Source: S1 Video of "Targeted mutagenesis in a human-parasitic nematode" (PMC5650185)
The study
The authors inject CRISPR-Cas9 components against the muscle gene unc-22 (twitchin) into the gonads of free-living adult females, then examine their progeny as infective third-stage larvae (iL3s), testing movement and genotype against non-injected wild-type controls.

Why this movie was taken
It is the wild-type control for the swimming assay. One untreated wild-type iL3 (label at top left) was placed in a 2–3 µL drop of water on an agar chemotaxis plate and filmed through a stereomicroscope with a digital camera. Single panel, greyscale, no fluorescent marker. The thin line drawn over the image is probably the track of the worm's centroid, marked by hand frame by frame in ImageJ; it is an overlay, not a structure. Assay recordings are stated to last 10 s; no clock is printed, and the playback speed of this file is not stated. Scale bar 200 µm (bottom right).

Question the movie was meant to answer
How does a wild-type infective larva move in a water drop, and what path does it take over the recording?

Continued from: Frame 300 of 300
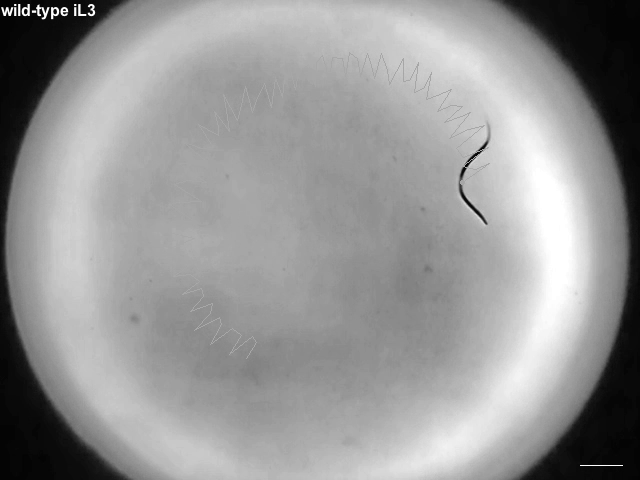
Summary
The larva swims by alternating dorsal and ventral muscle contraction, probably relayed from head to tail. The resulting bends push against the water and drive it headfirst. It runs through about 34 apparent bending cycles over frames 1–300, with no visible reversal, sustained pause or twitching. The tracked path zigzags because the mark sits on the mid-body, which sways with each stroke; the body's centre moves almost smoothly. It gains about 80–95 µm per cycle up to about frame 100, then a steady 70–80 µm in nearly every cycle to the end.

The larva first heads obliquely up the field, turns clockwise by frame 57, turns little to frame 96 and turns again to frame 135. The turn stalls near frame 159, then resumes and carries the larva across and steeply down the far side by frame 282, perhaps easing by frame 300. In *C. elegans*, twitchin regulates muscle contraction and relaxation. This regular gait fits intact twitchin but does not test it.

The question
The movie answers this clearly for one larva. It swims continuously forward by tailward-travelling bends, shown most directly in frames 1–27 and repeated to frame 300. Its path is a broad clockwise arc, about 2.8 mm long with sway removed and about 0.7 mm in radius, ending about 1.3 mm from the start. Frames 66, 135, 264 and 300 show the path building up, although the overlay is faint in places.

Speed and beat rate are answered only conditionally. No clock is printed, and a new image appears only every third frame, about three per cycle. If the file spans the stated 10 s, the larva beats about 3.4 times and advances about 0.28 mm per second; images this sparse cannot exclude faster beating. One larva cannot show how typical this path is. In the companion swimming recording, an unc-22-targeted larva coils and stays within about 0.12 mm of its start, so the two differ strikingly, but each is a single animal.

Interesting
1. The larva turns clockwise for most of the movie, and its body, averaged over whole cycles, is bent about 30° toward the turning side. This bias nearly vanishes during the stall and reaches 40–50° in several of the strongest turns. Biased dorsoventral drive is therefore likely, although the body may partly follow its own curved path. The round border is the microscope's field, not the drop's margin, so guidance by the drop cannot be judged. Filming the same larvae in larger chambers and after turning over, with tracer beads, would separate these.

2. The larva gains about a tenth less per cycle after about frame 100, as the turn sharpens, and then stays at that level even while the turn stalls. I am fairly confident of the step, and it does not look like progressive fatigue; tighter turning alone does not explain it, and a change in depth or drag could contribute. High-speed midline tracking of longer swims, in drops of different depth, could test it.

3. The larva sustains the same gait without visible interruption, suggesting a stable rhythm-generating circuit in this non-feeding stage. In *C. elegans*, motor neurons that sense bending pass it tailward, and more than one part of the forward circuit can generate rhythm (PMC5780042). Regularity is clear at this sampling, but brief irregularities could be missed. High-speed filming with a clock, then silencing candidate motor neurons or blocking the sensing of bending, would test how the rhythm is maintained.

